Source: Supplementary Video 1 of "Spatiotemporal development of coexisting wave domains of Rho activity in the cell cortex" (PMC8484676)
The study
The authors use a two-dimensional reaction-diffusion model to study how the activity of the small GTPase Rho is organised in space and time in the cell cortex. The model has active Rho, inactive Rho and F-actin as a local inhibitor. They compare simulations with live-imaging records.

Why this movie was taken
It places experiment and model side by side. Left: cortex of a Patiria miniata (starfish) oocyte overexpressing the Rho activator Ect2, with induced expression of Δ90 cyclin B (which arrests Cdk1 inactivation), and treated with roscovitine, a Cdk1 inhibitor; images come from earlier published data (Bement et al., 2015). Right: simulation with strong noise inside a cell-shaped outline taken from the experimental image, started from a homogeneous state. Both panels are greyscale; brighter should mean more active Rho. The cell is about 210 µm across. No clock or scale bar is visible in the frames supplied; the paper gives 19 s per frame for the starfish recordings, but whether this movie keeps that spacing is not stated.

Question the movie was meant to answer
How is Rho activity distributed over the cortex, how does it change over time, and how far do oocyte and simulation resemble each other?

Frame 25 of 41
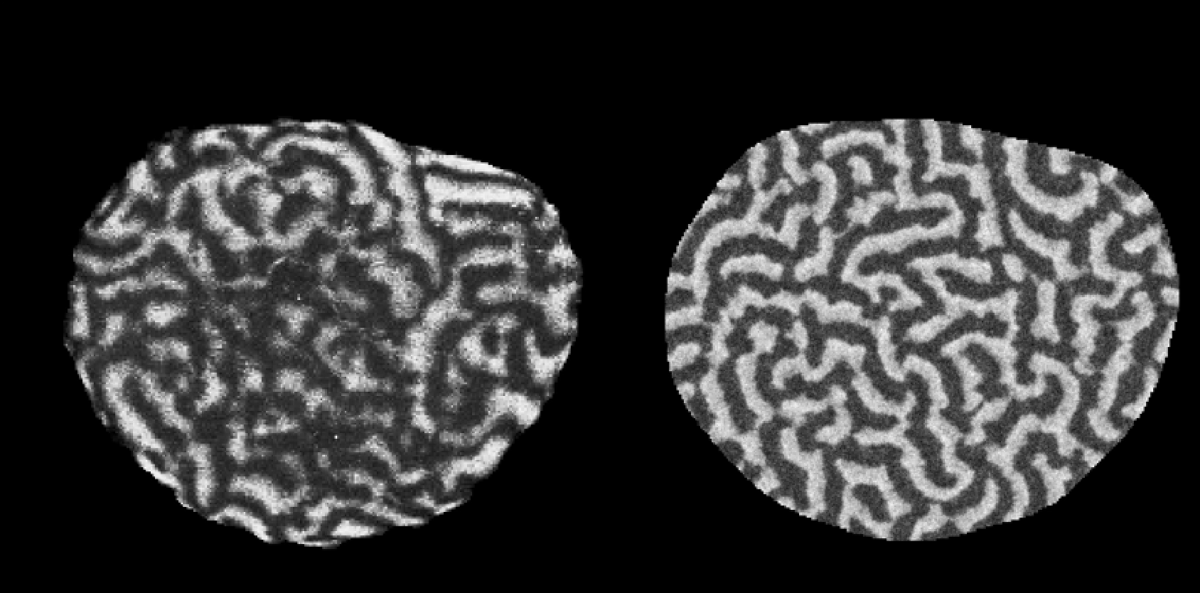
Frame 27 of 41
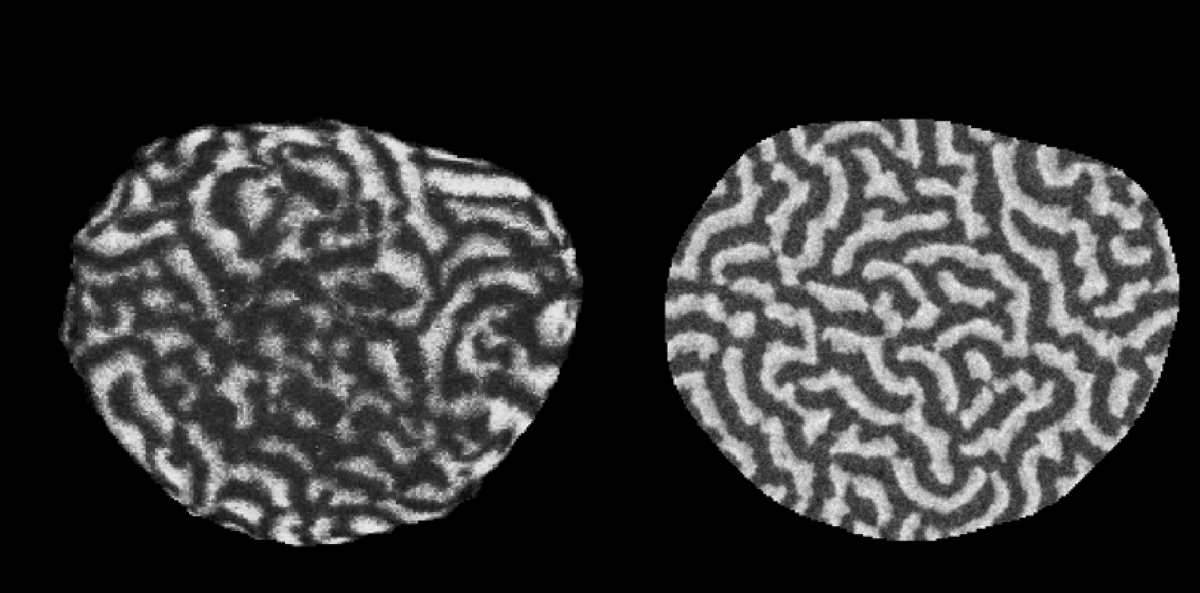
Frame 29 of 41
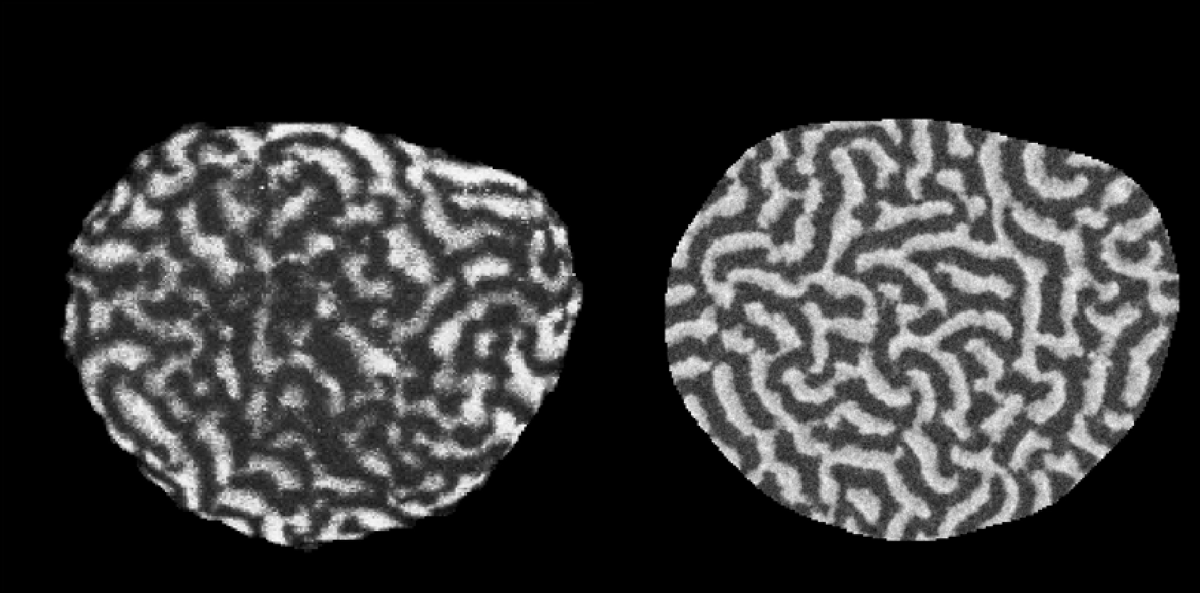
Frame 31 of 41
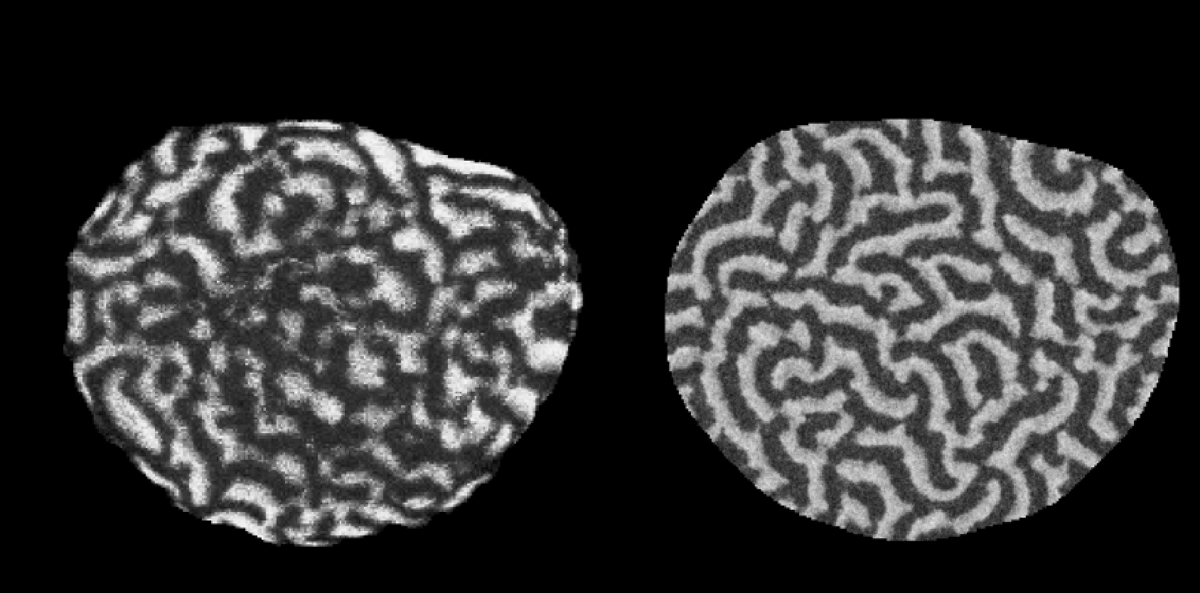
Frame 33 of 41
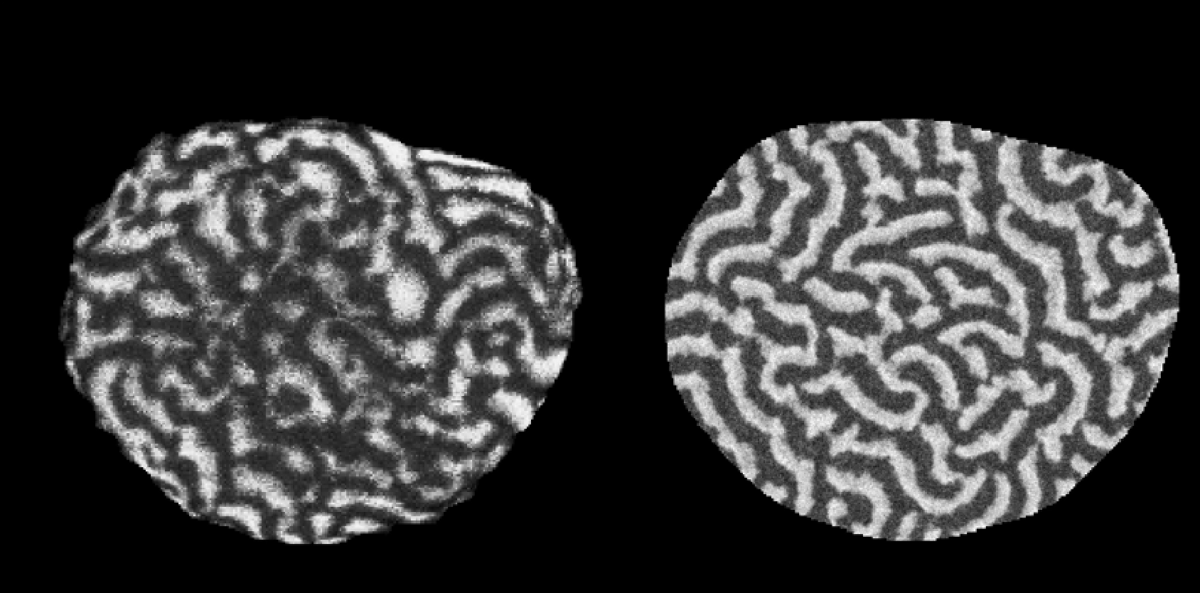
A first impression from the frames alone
The thick-front site looks like a repeating, slower source and not a single event. The notes treat the broad patch of frames 32–36 as one unusual front. Frames also show a broad patch in roughly the same territory at about 25–29, shifting toward the upper rim, and new activity there at 41. The three appearances are about eight frames apart, against six to seven at the top source, and the middle one keeps its first site active for about five frames against three. A longer active phase followed by a longer cycle would fit slow local F-actin inhibition, which is an inference. It lies beside the border between wave domains, where colliding fronts may also prolong activity.

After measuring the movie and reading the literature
Thick Rho front: one big beat of many
The unusually broad patch of Rho activity in this starfish egg cell arises at a place that pulses all through the film, so it is one oversized beat among five, at a rhythm towards the slow end of this cell's normal range and not clearly a separate slow pacemaker.

In this starfish oocyte, waves of active Rho cross the cortex about every seven frames. The first reader saw a broad patch right of centre in frames 32-36 and proposed a repeating, slower source there. The repeating part holds; the slower part is undecided and weak. Two tests are missing: F-actin was not imaged, and no other starfish oocyte could be opened.

An 8 µm box, corrected for drift, beats five times, near frames 4.5, 12, 19, 25 and 33.5, and is rising again at the end. The broad patch at 25-29 is the frame-25 beat moving to the upper rim. Exposure is steady.

One of the five beats is outsized. It lasts 6.2 frames against 2.5-4.9, lies at the cell's 95th percentile for width and 99th for brightness, and makes the thickest patch in the cell, about 8 µm in radius. The thickness travels away with the front through frame 39.

Is the site slow? Intervals at one point are 7.8, 6.8, 5.8 and 8.3 frames, against a cell median of 7.0. Its mean period, 7.4, is at the 91st percentile of windows in this cell, so it sits at the slow end of normal. Larger beats here have longer intervals around them (rho 0.89 before, 0.45 after), but with four intervals this decides nothing. Across the cell, beat width within a pixel tracks the preceding wait (0.32) more than the following one (0.14), which favours recovery before a beat over delayed inhibition after it.

Where do beats come from? In all four that can be followed upstream, raw intensity peaks pass from left to right through the site, as in the averaged phase map. Two opposite windings flank the entry zone in about 90% of frames; the cell has seven such close pairs against none to two in randomised copies. I infer a small pair of spiral cores. Against this, small fixed rings drop to about 60%, raw rings show chevrons, and fronts passing from the dim centre remain possible. The simulation holds many more pairs (51), so such a pair is nothing special. Why one beat was large is untested; merging with an upper-left arm at 34-35 may contribute.

Source Figs 1, 2 and 7 and the text and captions read do not follow this site; supplementary panels could not be displayed. Michaud et al. 2022 already describe swelling, collapsing bursts and paired defects under excess Ect2. What remains is one site's history in one cell: ordinary behaviour, low interest.

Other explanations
1. Slower source whose longer activity lengthens its own cycle, by slow F-actin inhibition (first reader). For: site period at the 91st percentile; beat size against next interval rho 0.45, against preceding interval 0.89, but n=4 each; cell-wide FWHM against next interval raw rho 0.24, against preceding 0.36. Against: within a pixel FWHM against next interval is only 0.14, and stronger with the preceding one (0.32), so a long beat tends to FOLLOW a long wait (ordinary recovery) more than cause one. Needs F-actin imaging and the next interval after frame 33, which the film cuts off. Likelihood 0.15.
2. Fronts merely passing through from the disordered centre, no local core. Beats do come from the left in 4 of 4; the core evidence is moderate. This is the first reader's refuting condition in mild form. Likelihood 0.2.
3. Front collision at the domain border prolongs activity. Against: smooth left-to-right passage; the patch looks separate from right-hand waves while it forms (by eye). Against my view: it fuses with an upper-left arm at 34-35, so merging may add to its size. Likelihood 0.1 as main cause.
4. Single isolated pulse: 5 of 5 beats against it. 0.02.
5. Artefact: steady mean, percentiles and frame differences. 0.02.
(Alternatives overlap; numbers are not exclusive.)

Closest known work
PMC9206115, Michaud et al. 2022 (opened in passages): nearest. Starfish oocytes with excess Ect2 show irregular high-amplitude bursts whose broken fronts swell and collapse; period, temporal width and amplitude per oocyte; model spiral turbulence with opposite-charge defect pairs and periodic kymographs; latrunculin brightens and broadens Rho waves. Same: swelling bursts, paired defects, regular rhythm. Left as new: only the beat-by-beat record of one site in this cell.
PMC4905281 (opened): Rho front with inhibitory F-actin behind; mechanism only.
PMC8484676 (source, opened): wave domains, no site history.
PMC4849138, tried from memory as Bement et al. 2015, origin of the recording: not in the open collection; unchecked.

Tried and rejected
- Beat size uncoupled from timing: withdrawn; four intervals, both correlations positive.
- Rhythm 'ordinary' without qualification: narrowed; site period is at the 91st percentile.
- Fixed-threshold width-gap correlations: biased by local brightness; replaced by half-height widths.
- Single-pixel defect tracks as sole evidence: replaced by ring test with surrogates.
- Paired cores as something special: the simulation has far more (139 cores, 51 pairs, against 43 and 7 in the oocyte), so ordinary for this kind of medium.
- Frog movies: width spread larger in experiment than simulation, but F-actin in another system; no test of this site.

